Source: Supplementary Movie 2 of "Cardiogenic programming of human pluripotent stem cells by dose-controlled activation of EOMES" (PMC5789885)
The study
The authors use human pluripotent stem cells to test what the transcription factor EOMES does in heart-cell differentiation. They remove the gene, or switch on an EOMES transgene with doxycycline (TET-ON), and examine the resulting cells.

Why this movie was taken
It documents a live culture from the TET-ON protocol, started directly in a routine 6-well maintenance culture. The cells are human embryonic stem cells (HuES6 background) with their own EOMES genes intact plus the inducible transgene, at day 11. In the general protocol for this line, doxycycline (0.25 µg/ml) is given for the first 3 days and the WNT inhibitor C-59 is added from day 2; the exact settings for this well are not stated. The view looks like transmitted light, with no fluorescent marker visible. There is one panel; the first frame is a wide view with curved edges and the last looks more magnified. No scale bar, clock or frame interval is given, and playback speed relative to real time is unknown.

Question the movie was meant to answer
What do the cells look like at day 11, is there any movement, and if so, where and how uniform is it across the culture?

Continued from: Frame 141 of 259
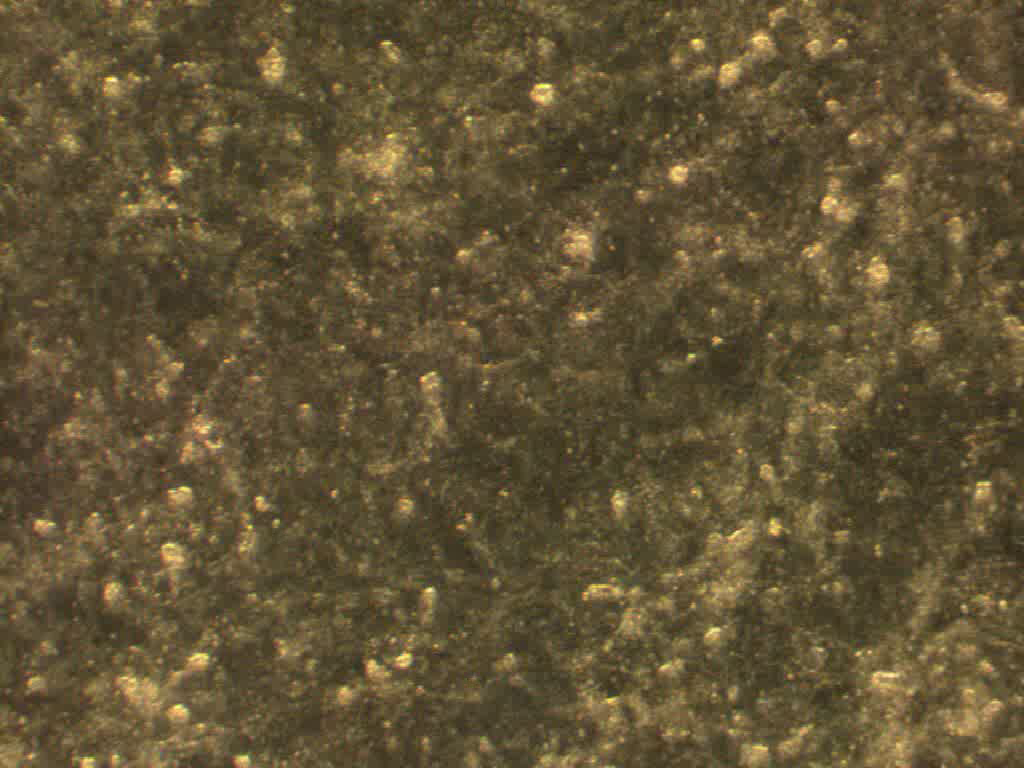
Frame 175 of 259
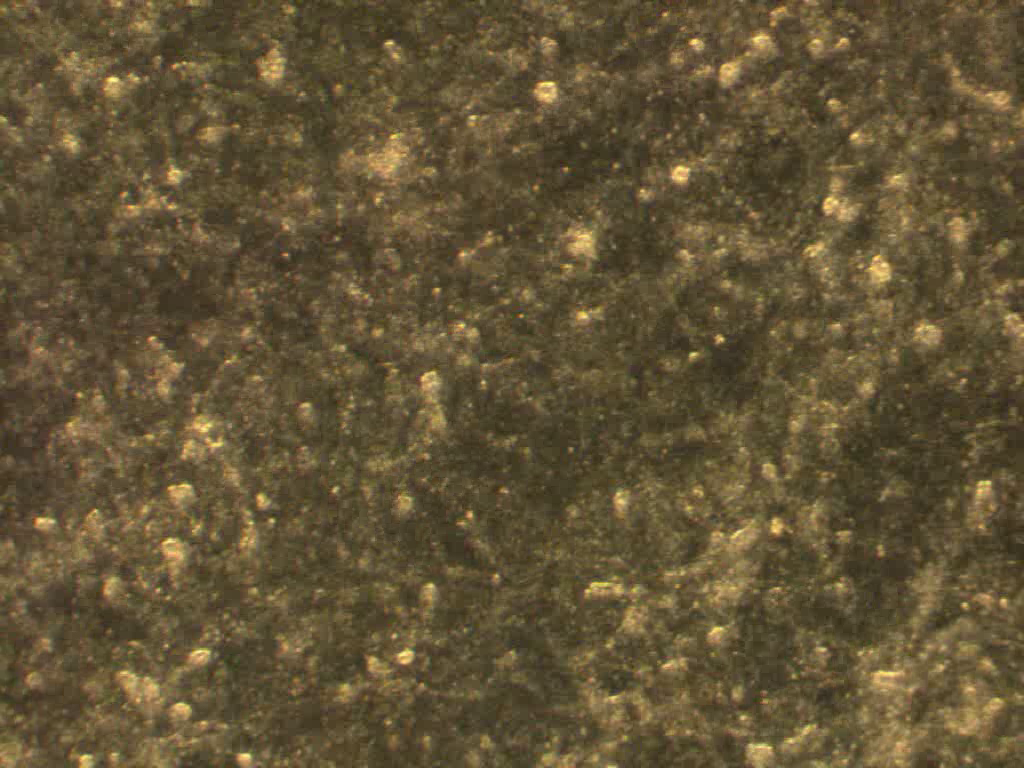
The sheet beats across this field as well, but more than one front passes through it. On one side, a strip of shortening starts near the lower edge and climbs to the upper edge in about ten frames, then a second one starts from the same place some 26 to 27 frames after the first. Between them, another strip enters from the opposite lower corner and runs inward. Refractile cells on the layer swing by about a quarter of their diameter and return as each front passes, and nearly all of them move at some time. Drift would carry them all together. Coupled cardiomyocytes are probably being excited from two directions, either by two sources or by one wave that has divided and curved round.

The oblique band is not passive: the inward-running strip passes through it, and the tissue there shortens by 1 to 2% and lengthens again. The coarse texture may therefore include contractile cells, although neighbours could also squeeze it. The longer interval between beats than in the earlier fields may mean that not every front gets through here. Staining would still be needed to prove the cells' identity.

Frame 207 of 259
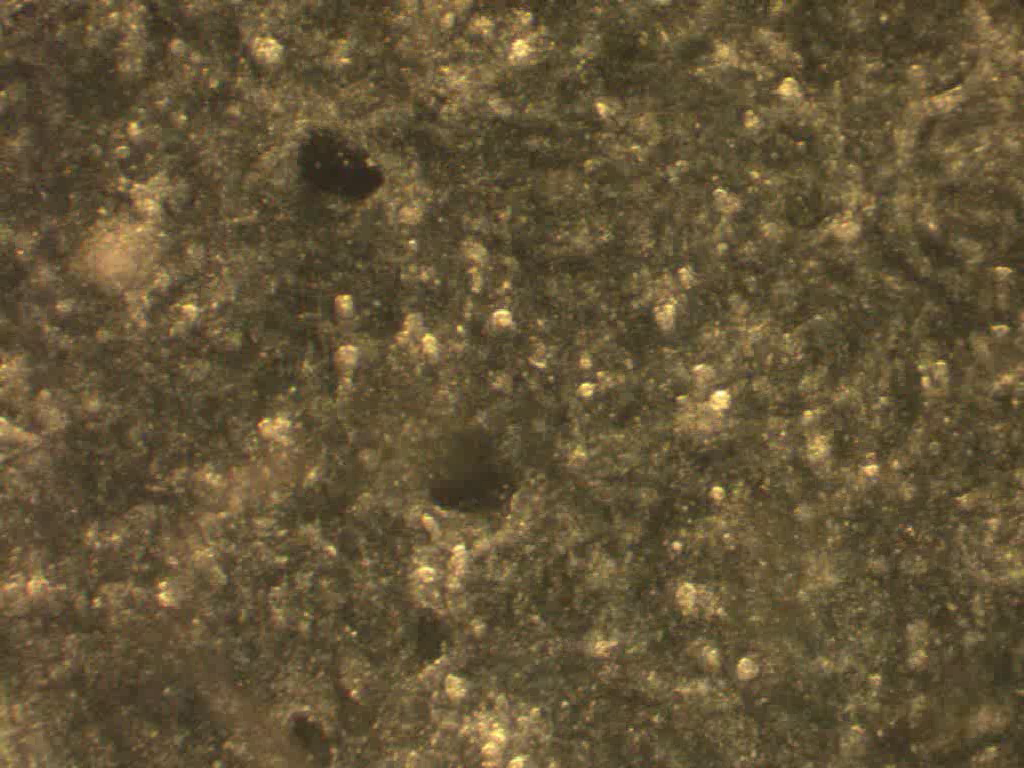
The sheet beats in this last region too, with a clear pull and recoil around the end of the settling. After the view travels here, the image still jolts, but the opaque body and the dark hollow jolt together and keep their spacing, so they serve as fixed marks. Measured against them, refractile cells on the far side of the hollow shift toward the opaque body by about a third of a cell diameter and then return fully by the last frame. Cells nearer the two dark bodies hardly take part. Drift would move marks and cells equally, so cardiomyocytes in the layer on that side are probably shortening and relaxing, carrying these cells with them.

The hollow looks evenly dark as the view arrives, then washed out, then dark again, so its changing margin is probably video compression rather than a tilting rim. It may be an opaque clump rather than a pit, like the sharply edged body nearby. Cells otherwise cover the area densely, so the contractile cells lie within a broad, uneven layer rather than isolated colonies.

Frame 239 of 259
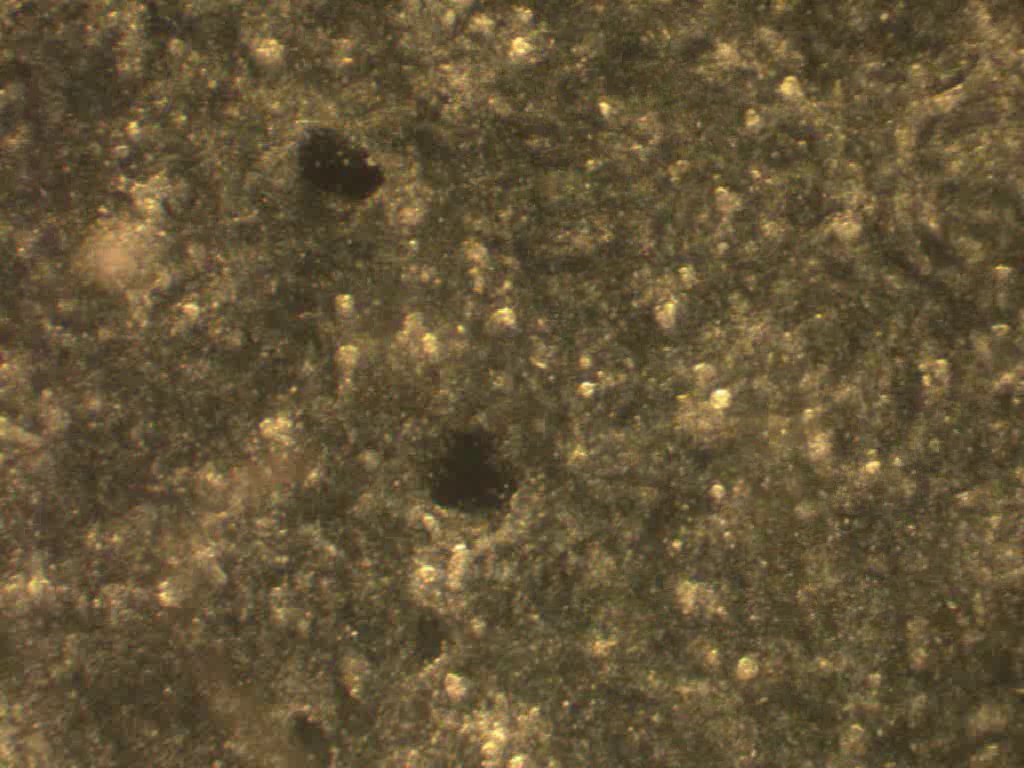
The sheet beats rhythmically in the fixed view: two complete contractions follow each other, 17 to 18 frames apart. Each starts as a strip of shortening near the edge beside the opaque body, crosses away from it at four to five cell diameters per frame, then turns along the far side of the field. Refractile cells there are drawn inward by up to about half a cell diameter, return, rest for a few frames, and are drawn in again by the same amount along the same path. The two dark bodies keep still throughout, so the stage is not moving. Coupled cardiomyocytes in the layer are probably being excited in the same order at every beat, with the refractile cells as passive riders.

Movement is uneven in size. It is strongest on the side away from the dark bodies and weakest around them, where cells shift by only about a tenth of a diameter. Tissue there may be less contractile, more firmly attached, or balanced between opposing pulls. The dark hollow stays evenly dark through both beats, so it does not open or close with the contraction and could be an opaque clump rather than a pit.

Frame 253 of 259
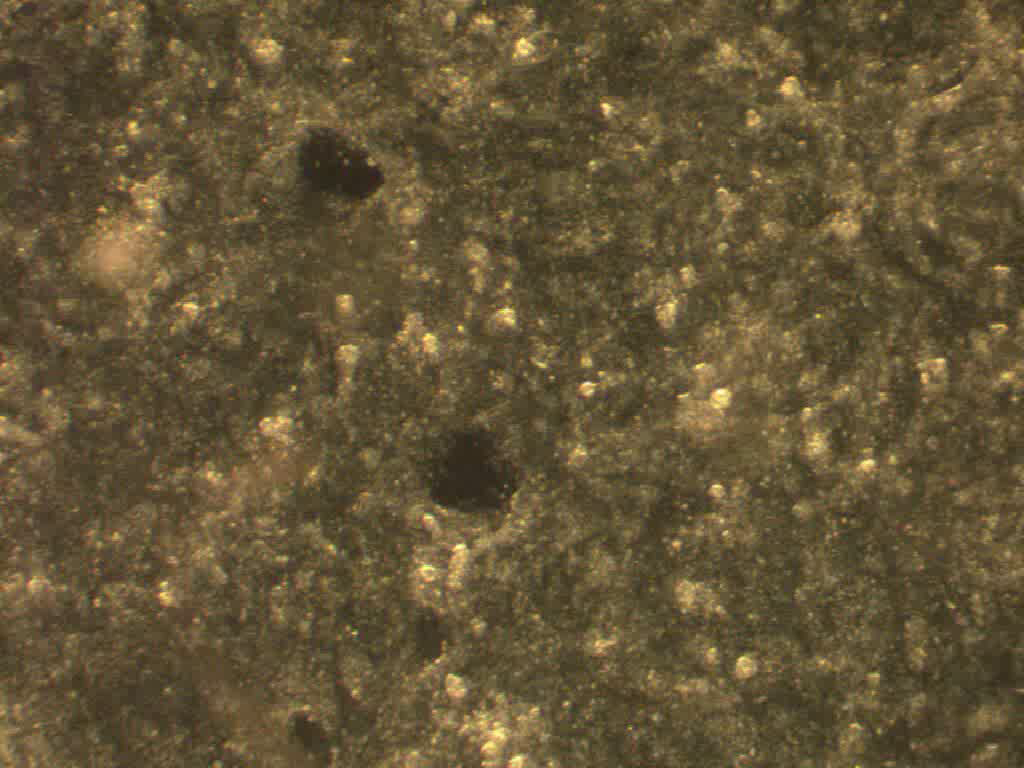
The sheet completes its relaxation, rests, and then beats again along the same path, with the peak 16 frames after the previous one. After several frames of near stillness, the strip of shortening reappears near the edge beside the opaque body and crosses to the far side. At its peak, tissue on the side nearer the dark bodies and tissue at the far lower edge have moved toward each other, by about a third to half of a cell diameter, so the layer between them is the part that shortens. The brightest cell lies between and moves only about a fifth of its diameter, probably because opposing pulls nearly balance there. The two dark bodies stay in place.

Recoil has just begun in the last frame, which argues against a slow, non-muscle tension. Repeated, travelling shortening fits electrically coupled cardiomyocytes well, although appearance and movement alone do not identify the cells. Pale haze also brightens around the brightest cell as the pull peaks; shortening tissue could thicken that way, but focus or compression could produce it.

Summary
Human embryonic stem cells, given EOMES from a doxycycline-switched transgene, form a nearly unbroken, uneven layer at day 11 (frame 1), and that layer beats. In the mouse embryo, EOMES is needed for cardiac mesoderm and helps activate Mesp1 (PMC10233716); falling WNT then favours cardiac fate.

The enlarging view hides any beat until about frame 31, when small local shifts begin to stand out from it. Every steady view after that shows contraction: strips of tissue shorten by about 1 to 4%, travel across the field at roughly three to five cell diameters per frame, and relax behind the front. Refractile cells riding on the layer swing by about a fifth to a third of their diameter, at most a little over half, and return. The beats repeat every 14 to 15 frames in the first field (frames 47 to 69), about 19 to 20 in the second (88 to 119), 26 to 27 in the third (142 to 175) and 16 to 18 in the last (207 to 259), where relaxation after the final peak is nearly complete when the movie ends. The frame interval is unknown, so none of these can be turned into a rate per minute.

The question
The cells form a dense, broadly continuous layer with thicker-looking patches, refractile rounded cells and a few dark bodies. There is movement of the tissue itself in all four fields that were held steady, and nearly all of each field takes part. It is not simultaneous: contraction passes through as a wave, so a few frames compared alone make it look patchy. It is not equal everywhere either. Tissue near the two dark bodies of the last field moves least (frames 207 to 253). Rhythmic, travelling shortening strongly suggests coupled cardiomyocytes, but no marker proves it, and only parts of the well were viewed steadily. The movie shows no culture without EOMES induction, so it cannot say how much of the beating depends on the transgene.

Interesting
First, the waves may circulate. In the last field each front crosses one side, turns along the far side and returns on the same path every 16 to 18 frames (frames 207 to 259), and in the third field fronts arrive from two directions. A wave re-entering its own path would do this, and so would a regular pacemaker outside the view. Spontaneous re-entry is known in rat cardiac monolayers (PMC4452796). That it happens here is a guess; calcium or voltage imaging of the whole well would decide.

Second, the order of shortening may not be the order of excitation. In other human cardiomyocyte sheets, excitation spread one way while contraction began at several sites (PMC7511828), and in a model of cells on rigid surfaces, stronger cells stretched weaker neighbours (PMC9299844). The weakly moving tissue around the dark bodies could be non-contractile, stiffer or balanced between pulls. Calcium imaging together with motion maps and troponin T staining would separate these.

Third, many rounded refractile cells stay on the layer and ride every beat (frames 175 and 253). They could be dying cells, perhaps ones that failed to adopt a supported fate, or dividing cells. Their attachment is likely; their state is unknown. Cleaved-caspase-3, phospho-histone H3 and troponin T staining would distinguish these.

